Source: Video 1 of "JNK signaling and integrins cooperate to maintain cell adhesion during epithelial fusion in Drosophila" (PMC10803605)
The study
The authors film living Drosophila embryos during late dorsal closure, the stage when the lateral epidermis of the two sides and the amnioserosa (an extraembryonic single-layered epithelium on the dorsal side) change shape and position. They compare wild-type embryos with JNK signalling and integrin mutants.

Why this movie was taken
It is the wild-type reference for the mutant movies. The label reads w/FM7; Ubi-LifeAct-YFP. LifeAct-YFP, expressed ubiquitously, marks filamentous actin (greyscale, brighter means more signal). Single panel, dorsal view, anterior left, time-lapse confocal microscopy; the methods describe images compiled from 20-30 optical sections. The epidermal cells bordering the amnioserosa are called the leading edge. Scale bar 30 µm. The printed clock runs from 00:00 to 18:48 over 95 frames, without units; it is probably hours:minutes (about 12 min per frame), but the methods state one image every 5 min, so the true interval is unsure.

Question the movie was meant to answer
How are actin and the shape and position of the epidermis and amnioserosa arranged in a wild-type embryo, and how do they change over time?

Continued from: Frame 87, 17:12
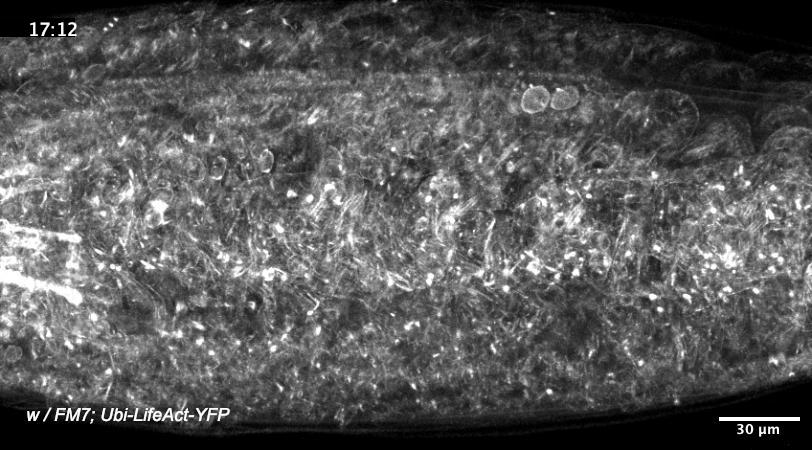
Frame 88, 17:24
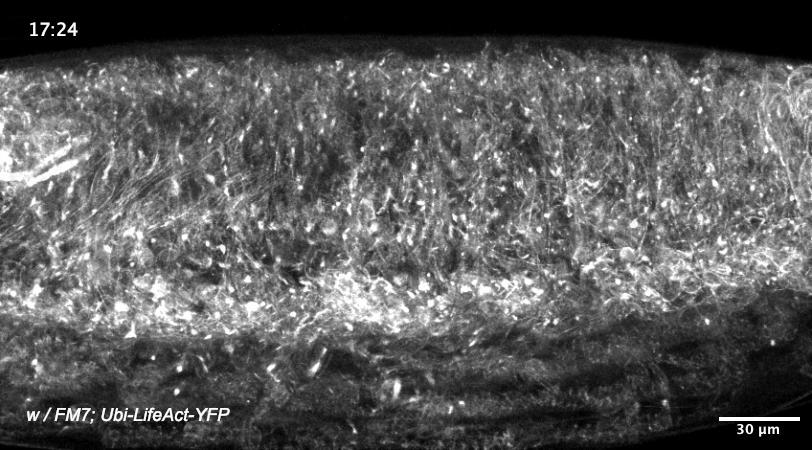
The body wall finishes relaxing, and the embryo probably rolls further, again within one frame. The posterior flank bulges of 17:12 are gone, leaving a nearly smooth outline, with only curved, ring-like fibres at the posterior end. The dim lateral strip is lost from one flank while another appears along the opposite one, and the anterior rods lie roughly 25–45 µm nearer the flank where the first strip was. These shifts fit a single roll about the long axis. Only one thick rod and a thinner partner remain, now oblique, so their bilateral identity stays unproven.

Fine LifeAct-rich fibres run across much of the trunk, with an oblique, fanning set anteriorly, much like the relaxed posture at 14:24. They are probably body-wall muscle, though fine epidermal actin could contribute. Spindle-shaped bodies are dispersed among them, supporting attachment near the wall. The touching rimmed bodies are no longer visible, consistent with passive carriage, while brighter rounded bodies crowd a longitudinal band beside the new dim strip.

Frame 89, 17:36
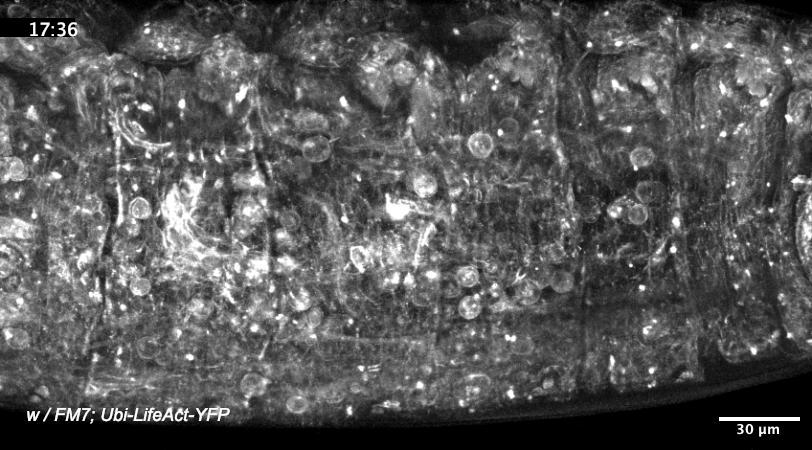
The body wall contracts again, restoring segmental folding within one frame. Furrows cross much of the back, roughly 55 µm apart anteriorly and 35–40 µm posteriorly, and bulges return along one flank, much as at 15:36. LifeAct-rich streaks line the two anterior furrows, as at 16:24, supporting muscle ends or attachments near segment borders, although folded epidermis could also brighten there. The trunk shifts toward the bulging flank and the dim strip on the other side is lost, so rolling probably accompanies contraction.

Most fine transverse fibres and the anterior rods leave view, while curved and fanning LifeAct-rich fibres up to about 30 µm long appear anteriorly, perhaps muscle or tracheal branches.

Many rimmed bodies, about 8–11 µm across, reappear over several segments, some touching and some with bright inclusions. Their return with folding again favours passive carriage, but their spread shows they are not confined to lobes. They resemble macrophages in size and contents, but their identity remains unproven.

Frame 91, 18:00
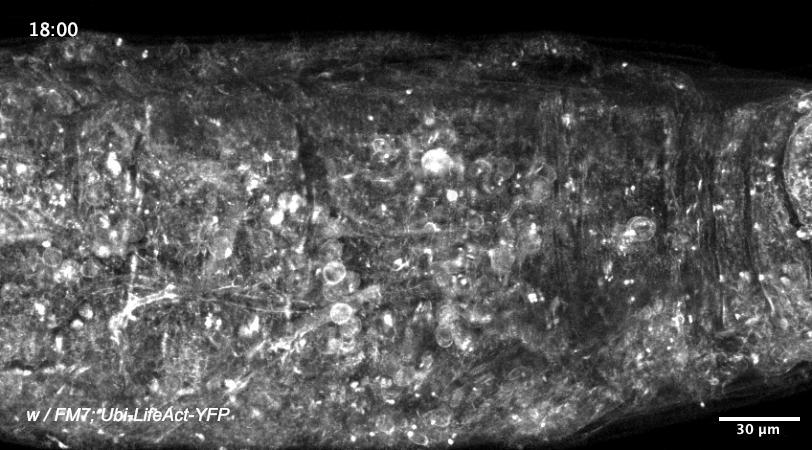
The body wall unfolds again, but relaxation is uneven along the trunk. The flank bulges are gone by 17:48, leaving a smooth outline and narrow furrows. By 18:00 the two anterior furrows are slightly farther apart (about 57 to 63 µm), whereas the posterior end is pleated by folds only about 12–17 µm apart, finer than segments. The posterior muscles may be shortening while anterior ones relax, as in the contraction waves of other late embryos, but frames this sparse cannot show a wave travelling; bending could also pleat the wall.

A LifeAct-rich branching structure lies at the first anterior furrow by 17:48 and moves with it, by about 15–18 µm, by 18:00, when thin processes run from it toward the next segment. A fainter one of the same form lay at this furrow at 10:48–12:48 and again at 16:48, so it is a fixed body part. Its shape favours trachea over muscle, although the broader oblique rods nearby could be muscle.

Rimmed bodies thin out by 18:00. A posterior one, about 10 µm across with internal structure, lies within about 6 µm of one seen at 17:36 and again at 17:48. If these are the same body, it may be lodged or attached, so free drift may not apply to all of them.

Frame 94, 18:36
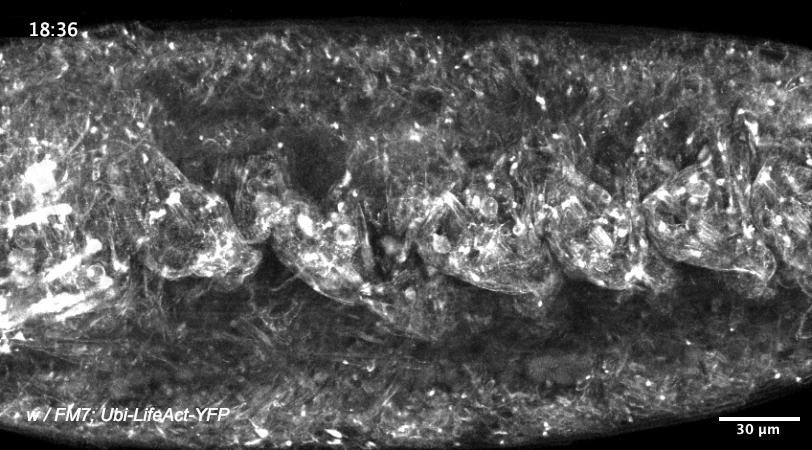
The body wall relaxes, partly refolds, then shifts in one frame back to the lobed posture of 16:12 and 17:00. The trunk is smooth at 18:12, crowded with spindle-shaped LifeAct-rich bodies but also with about ten faint rimmed bodies, roughly 8–12 µm across, mostly from mid-trunk backward. Rimmed bodies can therefore be in view while the wall is smooth, which weakens the link between folding and their return. At 18:24 the two anterior furrows reappear, and the branching structure returns within a few micrometres of its 18:00 position, as expected of a fixed body part, probably trachea.

By 18:36 lobes and clefts recur about 50–55 µm apart anteriorly and 37–40 µm posteriorly, with oblique fibres repeating in several. This supports segmental muscles buckling the wall while the embryo rolls, although fat body could fill the lobes. Several thick, parallel anterior rods accompany them; more than two argues against a simple bilateral pair, leaving pharyngeal muscle or mouthpart skeleton possible.

Bright rimmed bodies, some 12–13 µm across, appear at 18:24 and are gone from that place by 18:36, fitting passive carriage. The posterior body suspected of being lodged is no longer in place by 18:12, which weakens that idea.

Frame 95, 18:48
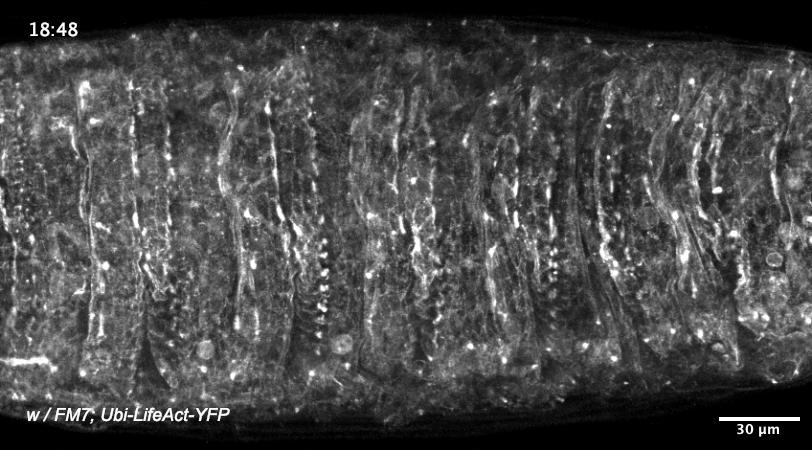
The body wall ends the movie segmentally pleated, switching from the lobed posture to trunk-wide transverse folding within one frame, probably by muscle contraction while the embryo rolls. The lobes and their clefts are gone. Two or three LifeAct-rich lines now cross the trunk per segment, roughly 10–20 µm apart, with the set repeating about every 50–56 µm anteriorly and 43–45 µm posteriorly. The lines probably mark furrows and rows of muscle–tendon attachments, though folded epidermis could also brighten there.

Next to the furrows some rows resolve into regular, tooth-like puncta, about 5–7 µm apart in the clearest row and often doubled. Similar short rows lay along one flank at 16:36. This ordered, segmental spacing strengthens the view that many small LifeAct-rich bodies are anchored in the body wall; tendon cells or residual actin at denticles or hairs could produce it.

The anterior rods leave view except for one piece, about 19 µm long, near a flank. Rimmed bodies, 6–8 µm across, are now isolated, again fitting passive carriage. No opening reappears along the back, so closure withstands hours of movement.

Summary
Two epidermal sheets close over the amnioserosa by margin approach and zippering at both canthi. From other work, amnioserosa contraction, the leading-edge actomyosin cable and protrusions drive this. The opening shrinks from about 195 × 80 µm at 00:00 to 145 × 36 µm by 00:48, the flanks meet at about 01:48–02:00, and the continuous actin seam is lost by 03:12, suggesting cable disassembly after fusion.

From about 01:00, posteriorly first, the epidermis assembles apical-looking LifeAct puncta. They lengthen into aligned spikes by 04:24, probably hair or denticle bundles, but already begin to fade anteriorly from about 03:36 and are largely gone by 08:00. A gut-like network below, in view from about 05:00, deforms and is nearly gone from view by 10:00.

Segmental grooves, smoothed out by 08:00, return from 08:48, then fold and unfold repeatedly, with abrupt posture changes from 14:12, probably from muscle contraction and rolling. Segmental pleats and ordered puncta end the movie at 18:48, and no dorsal opening reappears. The clock units are unsure, so absolute rates are too.

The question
The movie answers partly: clearly for the epidermis, less so for the amnioserosa. At 00:00 a smooth, continuous actin cable borders an eye-shaped opening, lateral cells are elongated dorsoventrally, and patchy actin fills the amnioserosa. By 00:48 the opening has lost about two-thirds of its area and seams trail the canthi; closure is complete by 02:00 and the seam has gone by 03:12.

The fainter second outline at 00:48 suggests amnioserosa tucked beneath epidermis, and the study's Moe-GFP wild-type movie, where polygonal cells continue under the epidermis, supports this. Projection hides depth and LifeAct does not identify tissue, so its final fate is unresolved. Force, JNK activity and integrin adhesion are not measured, and later frames mainly show body-wall movement.

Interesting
1. The faster canthus switches. The posterior one advances farther at first (about 30 versus 20 µm by 00:48), then the anterior one (about 75 versus 25 µm from 00:48 to 01:36). The switch coincides with the head fold moving forward, so local tension could change as the head involutes. I am fairly sure of the switch here, but this is one embryo. Tracking more embryos and laser-cutting each canthus, including in head-involution mutants, would test this.

2. Epidermal puncta appear by 01:00, before the flanks meet. Hair or denticle differentiation may therefore not wait for fusion, and in the study's hep1 mutant movie similar puncta and spikes form around a still-open back. I am fairly sure of the order; marking apical membrane and denticle proteins, then delaying closure without removing JNK signalling, would test whether the programmes are independent.

3. Rimmed bodies, mostly 6–13 µm across, some with bright inclusions, often vanish and return as the body wall folds (13:00–13:36, 15:36, 17:36). The link is loose: several are visible in smooth postures (15:12, 18:12), and at least one kept its segment between 10:24 and 12:00. They could be macrophages or cell remnants. Passive carriage by fluid or organs is likely for many, attachment possible for some, identity uncertain. Macrophage and amnioserosa lineage markers, faster volume imaging and blocking muscle contraction would separate these options.

